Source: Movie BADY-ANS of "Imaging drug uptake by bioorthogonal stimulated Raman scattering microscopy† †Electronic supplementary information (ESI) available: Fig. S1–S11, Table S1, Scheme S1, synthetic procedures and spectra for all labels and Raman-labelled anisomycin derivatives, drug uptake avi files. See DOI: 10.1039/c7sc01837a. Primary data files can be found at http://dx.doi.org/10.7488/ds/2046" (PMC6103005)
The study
The authors attach small alkyne Raman labels to the protein synthesis inhibitor anisomycin and use stimulated Raman scattering (SRS) microscopy to look for the labelled drug in human SKBR3 breast cancer cells.

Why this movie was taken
To test time-resolved SRS imaging of a drug in live cells. BADY-ANS (anisomycin with a bisaryl-butadiyne label) is added at 10 µM at t = 0 min. Single greyscale panel, no fluorescent marker: brightness is the SRS signal at 2219 cm⁻¹, the alkyne vibration of BADY-ANS, in a spectral region where cells have little signal of their own. SRS images can also contain background from competing optical processes. One image per minute; printed clock from 0 to 59 min; 1024 × 1024 pixels, 20 µs per pixel. Scale bar probably 10 µm, as in the matching figure.

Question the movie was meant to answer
Does signal at the drug's wavenumber change in live cells over the hour after dosing, and if so when and where?

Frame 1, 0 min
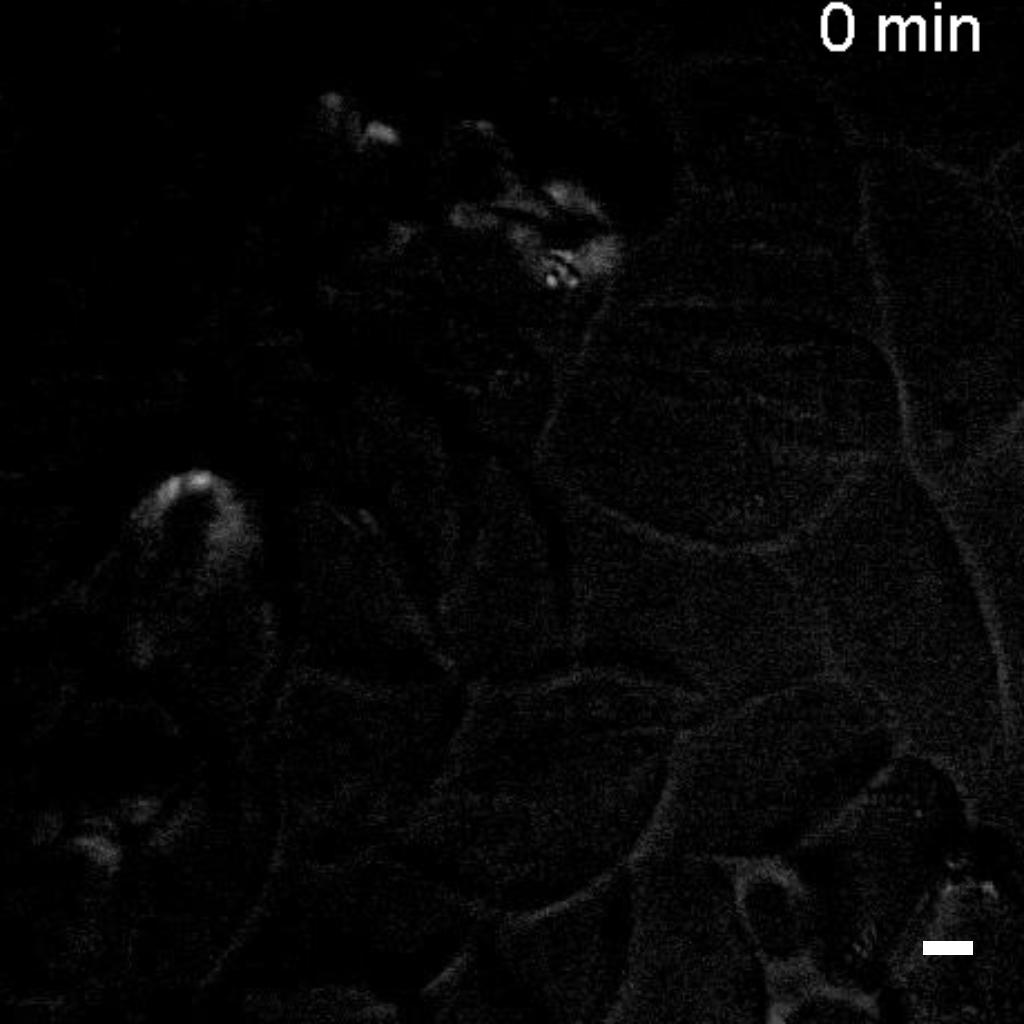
These are SKBR3 breast cancer cells, an epithelial line growing as a packed sheet, and each cell is making protein on ribosomes, many of them docked on the endoplasmic reticulum around the nucleus. Anisomycin is known to stop this work by binding the peptidyl transferase centre of the large ribosomal subunit, so no further amino acids can be joined to the chain. To get there, the drug must cross the plasma membrane, probably by passive diffusion, helped by the greasy bisaryl-butadiyne label. The experiment asks when BADY-ANS builds up inside living cells and in which compartment, since its alkyne vibrates where cell molecules are nearly silent.

At dosing, the cells hold little detectable drug: most interiors are almost as dark as their surroundings, with nuclei and cytoplasm barely distinguishable. Neighbouring cells show mainly as thin, faint borders, which are probably competing optical background at the cell edges rather than drug in membranes. A few places already give signal, including a cap curving around a dark centre in one cell, clustered patches near the top and a weaker perinuclear-looking ring at lower right. So early, these are more likely background from absorbing or scattering material than uptake, though very fast entry cannot be excluded. They set the baseline for judging later increases.

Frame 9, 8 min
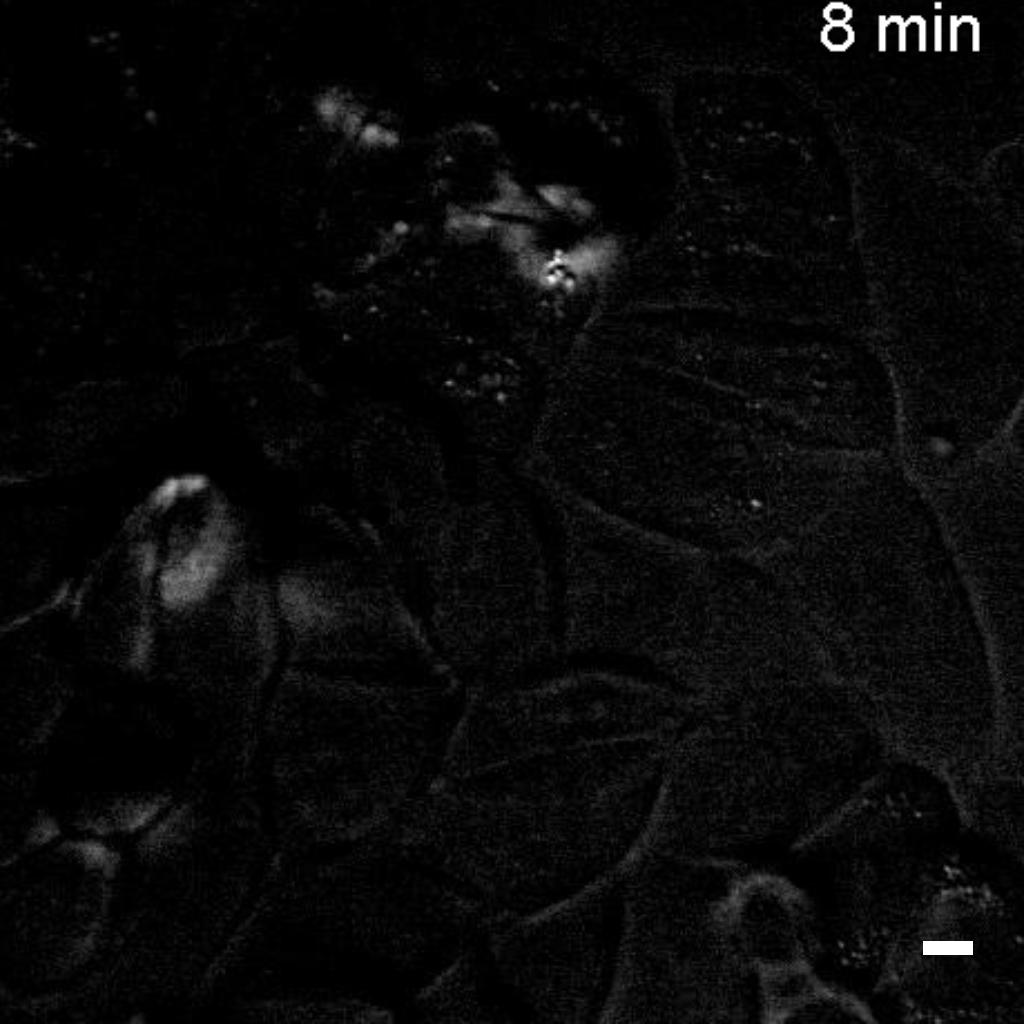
Most cells have not yet accumulated drug to a level SRS can detect: at 8 min their interiors remain nearly as dark as at dosing. This does not mean BADY-ANS is outside, because free drug near the 10 µM dose is probably too dilute to see, and in other work anisomycin blocks ribosomes at such doses.

The clearest change is local. In the cell with the bright cap, signal fills the cytoplasm below the dark centre from about 4–5 min and strengthens by 8 min, while a diffuse patch appears in its neighbour. This could be early uptake, but cell borders shift and soften over the same minutes, so movement or focal drift may have brought bright material into view.

Small granules, probably lipid droplets or vesicles, are visible by 1 min in several cells and become clearer in one upper cluster. They could collect a greasy drug, but such dense bodies also produce optical background.

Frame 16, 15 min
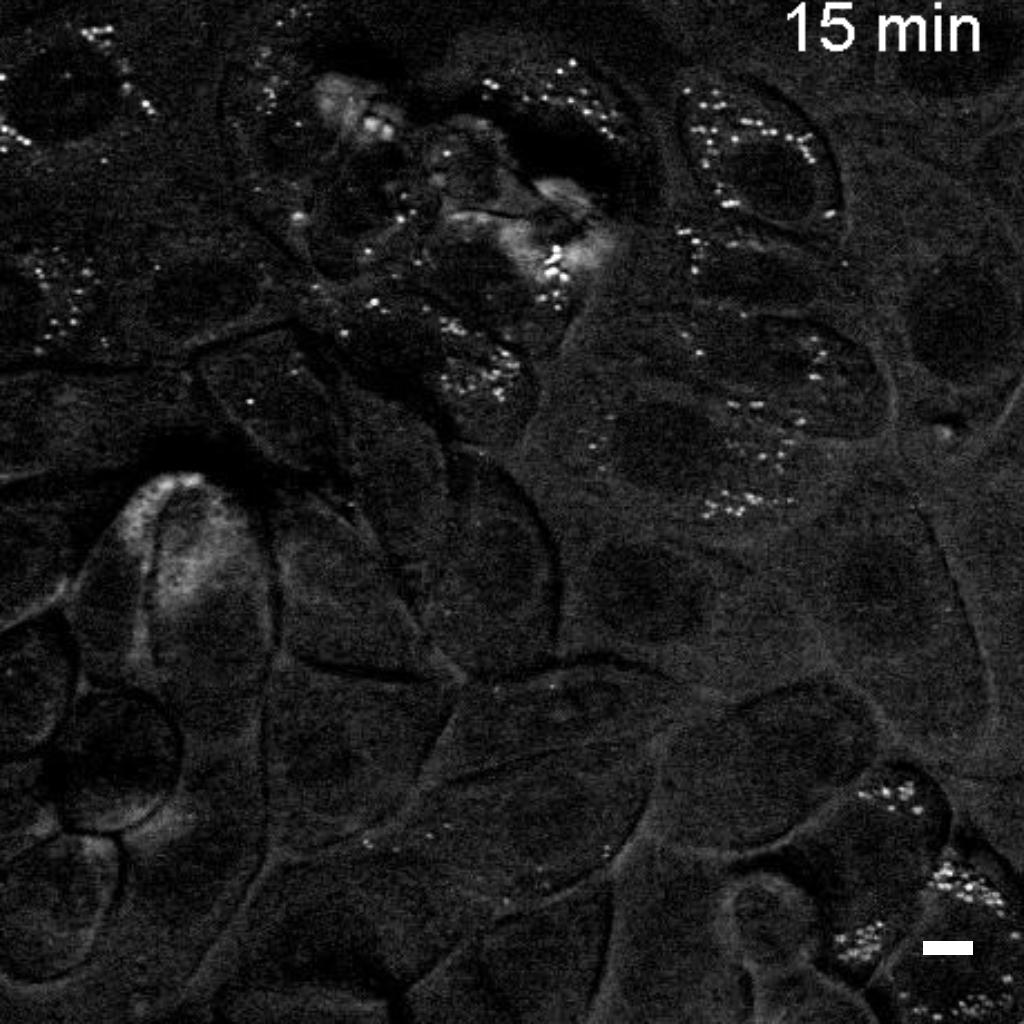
The cells now appear to be accumulating BADY-ANS in their cytoplasm. Little changes until about 10-11 min; then, from 12 to 15 min, signal rises in most cells across the sheet, and perinuclear cytoplasm becomes four to five times brighter than at 11 min. Granules beside many nuclei also become much brighter. Nuclei emerge as darker ovals because the cytoplasm gains more, but their interiors brighten about threefold too. So part of this first rise is not specific to cytoplasm: it could be drug reaching the nucleus, added background, or a change of focal plane.

Anisomycin's ribosomes lie in the cytoplasm, but at a few micromolar they probably could not bind enough drug to be seen. More likely the greasy drug is concentrating in ER and other membranes, and in granules that may be lipid droplets or acidic vesicles; another butadiyne-tagged, hydrophobic molecule was found in lipid droplets of HeLa cells [PMC10952743].

The delay is odd for simple diffusion, which should be fastest at first; slow mixing or a detection threshold could explain it. Focus probably also shifts, since many borders turn from bright to dark. A broad glow beside the upper cells lasts only the 11 min image, so it is probably something floating past rather than uptake. The diffuse patch beside the capped cell has faded, making early uptake there less likely.

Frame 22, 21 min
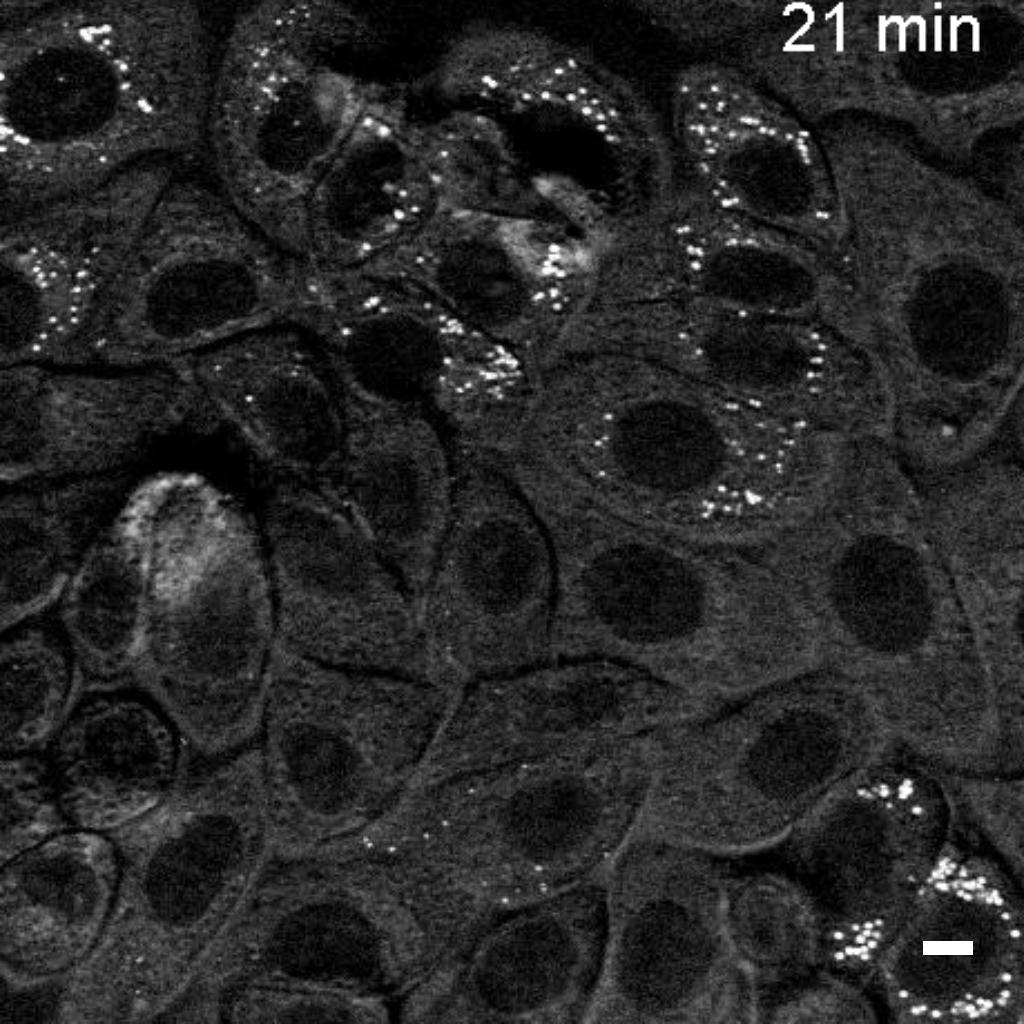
The cells keep loading their cytoplasm with what is probably BADY-ANS, while their nuclei largely stop gaining signal. From 15 to 21 min perinuclear cytoplasm brightens by about three quarters but nuclear interiors change little after 17 min, so the cytoplasm goes from roughly twice to three times as bright as the nucleus. Anisomycin is small enough to pass nuclear pores, so the contrast probably reflects where the drug is retained: cytoplasm is rich in ER, other membranes and ribosomes, which most of the nuclear interior lacks.

Granules beside the nuclei also brighten, mainly until about 17-19 min, but some cells have dozens and others almost none, although both gain diffuse signal. The diffuse pool therefore does not need visible granules. Granules could dissolve greasy drug if they are lipid droplets, or trap it if they are acidic and its amine stays basic.

The nuclei look darker mostly by comparison: only a few dim slightly, while the cytoplasm around them gains. That makes this stretch a better sign of retention than the rise before it. Signal dips briefly at 18 min in cytoplasm and in granules, so the imaging is not perfectly steady, and nuclei in some lower cells become clear only now, so a small focal shift may still contribute.

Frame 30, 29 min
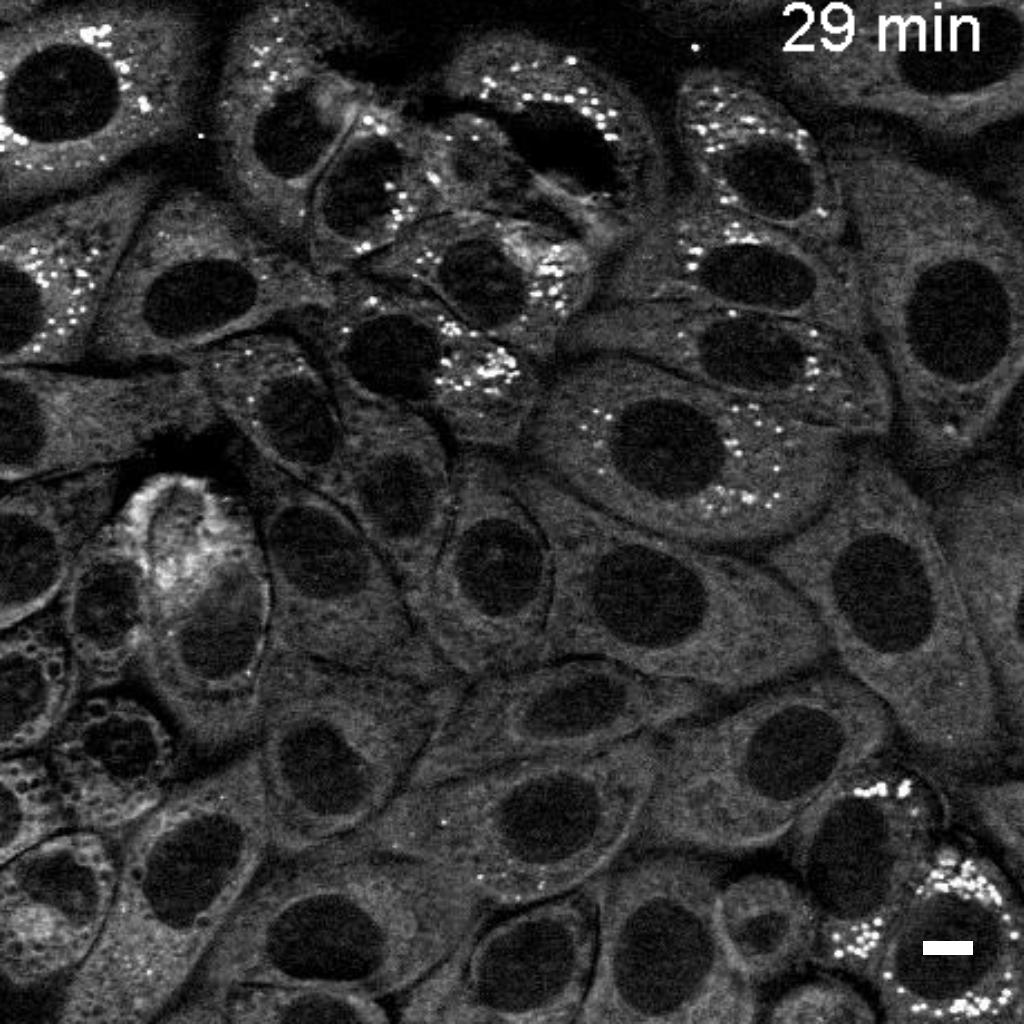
The cells are still building up what is probably BADY-ANS in their cytoplasm, and the gain is now mainly diffuse. Cytoplasm brightens steadily across the sheet, by about 40% from 21 to 29 min, while nuclear interiors stay level and the gaps between cells stay dark. A general rise in background would lift all three, so this favours retention inside cells, probably on ER and other membranes, above the undetectable level in the medium.

Granules do not keep pace: their brightness above the surrounding cytoplasm has levelled off in most cells, and several in the large central cell look weaker. The brightest may be saturated or leaving the plane, yet cells with almost none still gain signal, so granules are unlikely to be the main store.

A cluster of cells at lower left shows round, dark-centred vacuoles, sharper by 29 min. Their lumens are probably watery and hold little detectable drug, which argues against strong trapping there. Swelling or focal drift could reveal them; drift may also explain the wider dark gaps between cells.

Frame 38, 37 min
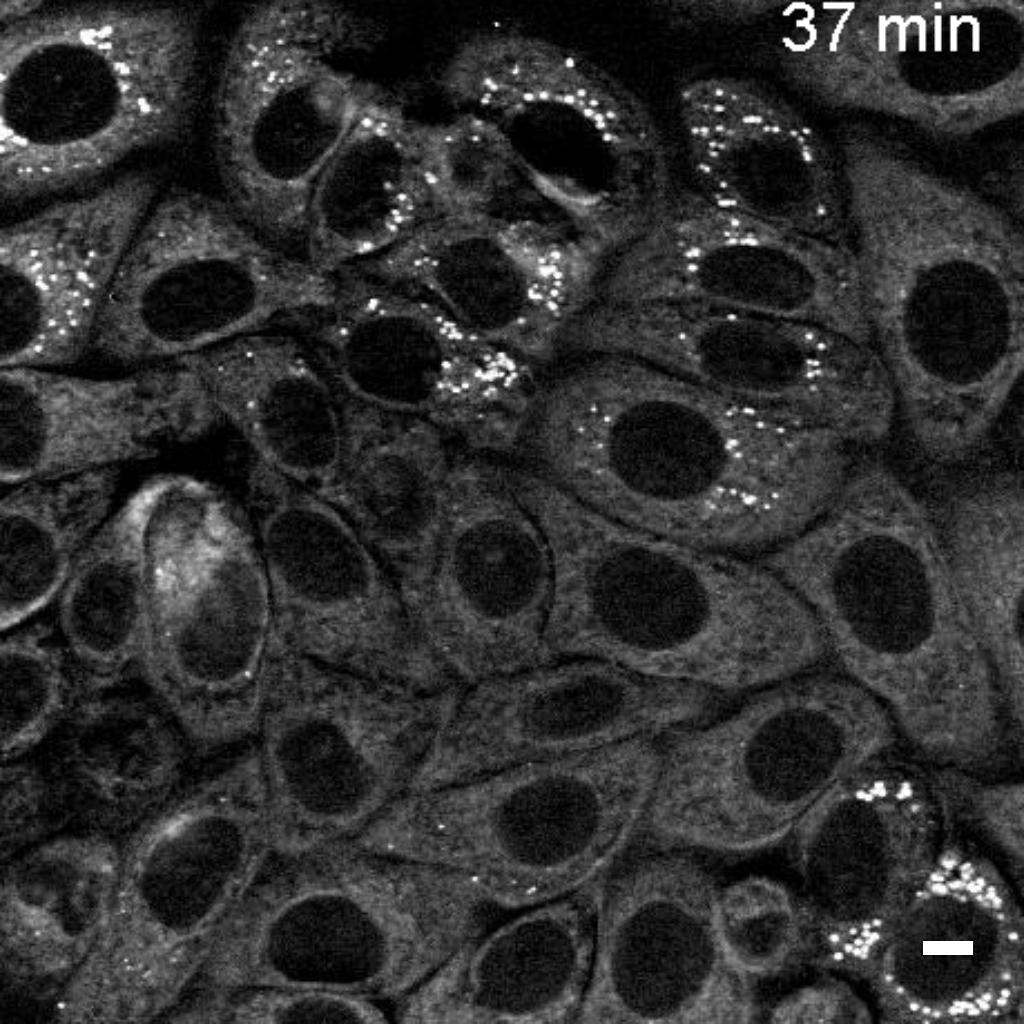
Most cells have stopped gaining signal visibly: from 29 to 37 min their cytoplasm stays about as bright and their nuclei stay dark. BADY-ANS entry and retention may be approaching balance with loss to the medium, although focal drift could hide a slow rise. Granules persist beside the same nuclei, so granule content looks like a stable property of individual cells, as expected if these are lipid droplets.

The lower-left cells change most. Their vacuoles are crisp at 30 min, fade by 32 and are nearly all gone by about 33-34, while nuclei remain visible; two or three of these cells then dim strongly by 36-37 min. Vacuole collapse followed by loss of cell contents is possible, but the small vacuoles beside a neighbouring nucleus vanish over the same minutes. The granule-rich cell at upper right also loses about a quarter of its diffuse signal while its nucleus changes outline, and a small central cell's nucleus blurs at about 37 min, so the plane probably moved through some cells. The vacuoles' earlier sharpening therefore looks less like swelling. A spot inside one central nucleus, probably a nucleolus, is not new: it was already visible by 29 min and is only slightly clearer now.

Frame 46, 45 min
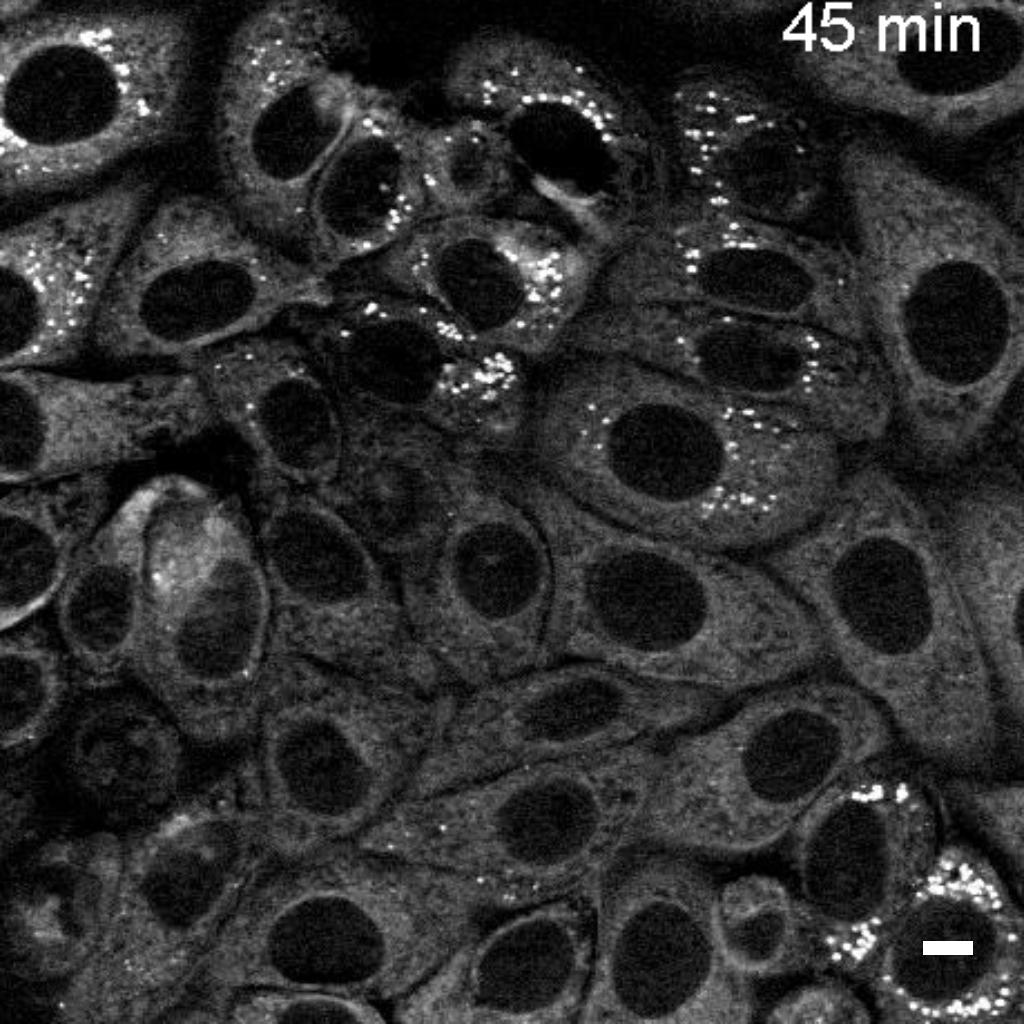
Most cells seem to be holding a near-steady load of what is probably BADY-ANS: over these eight minutes their cytoplasm brightens little, if at all, and their nuclei stay dark. A plateau that lasts this long fits reversible retention on membranes, with entry roughly matching loss, better than ongoing one-way trapping.

A few cells depart from this. The granule-rich cell at upper right loses diffuse signal and its outline while many granules on one side persist, and a small central cell fades too. At lower left, one nucleus loses contrast and its bright rim shrinks, while its dim neighbour persists as a rounded body in a dark surround. Selective drug loss would not blur nuclei, so these cells are more likely leaving the plane as they shift or change height. Most other nuclei stay sharp, so a large focus shift is unlikely, though a small one could affect cells of unusual height. Rounding from drug stress is possible but not shown.

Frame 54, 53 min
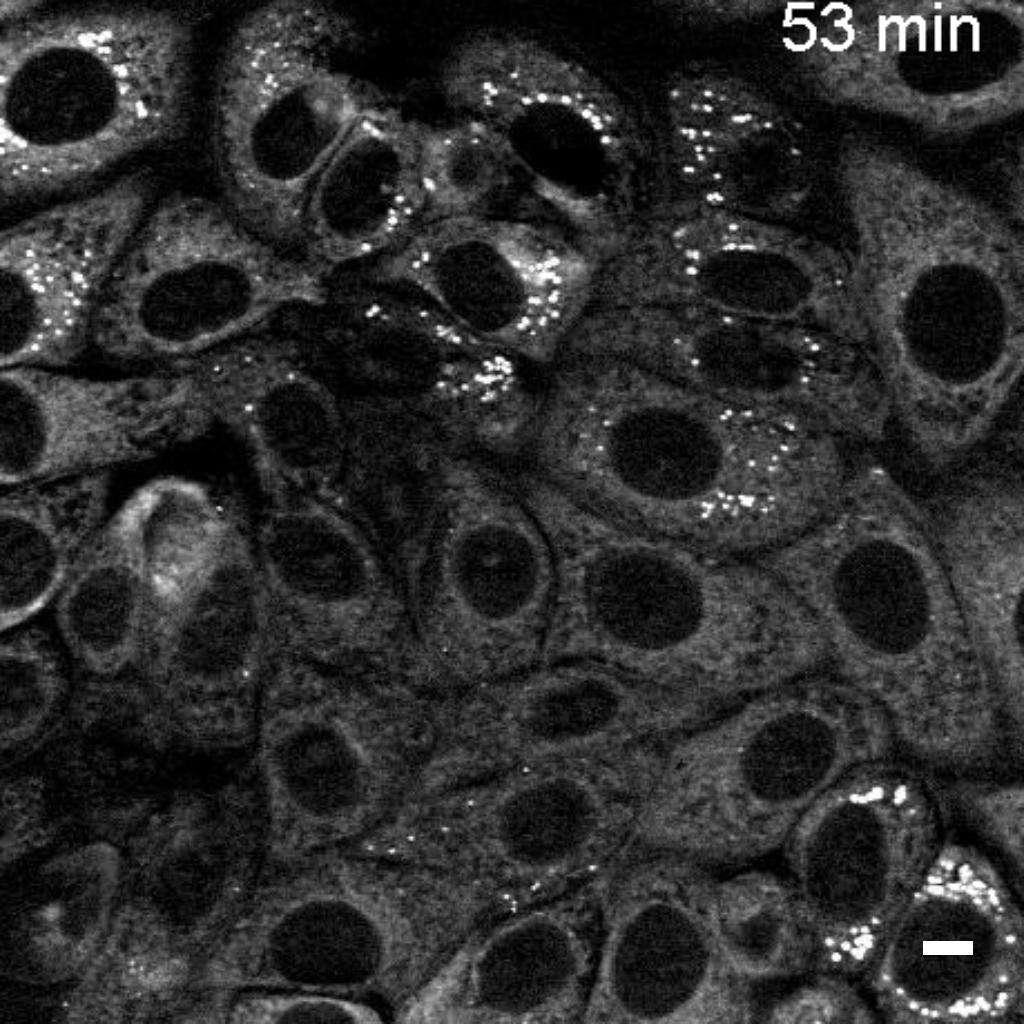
The cells as a population still hold their cytoplasmic load of what is probably BADY-ANS, but it is no longer rising, and diffuse signal falls in a band of cells from the centre to the lower left. Cells near the top left keep theirs, so neither general drug loss nor a uniform drop in detection explains this.

In the granule-rich cell just above centre, diffuse signal drops and the nuclear outline blurs while granules persist, as in the upper-right cell earlier. At lower left, the rounded cell body fades until 52 min and is almost gone at 53, as its neighbour's nucleus and bright rim also fade. Nearby, one nucleus narrows and another shows a clearer central spot, probably a nucleolus. Together these suggest a changing optical section, through cell movement, height change or uneven focal drift. Local efflux or cell damage remains possible, so the apparent plateau is weaker evidence for balanced entry and loss than I suggested.

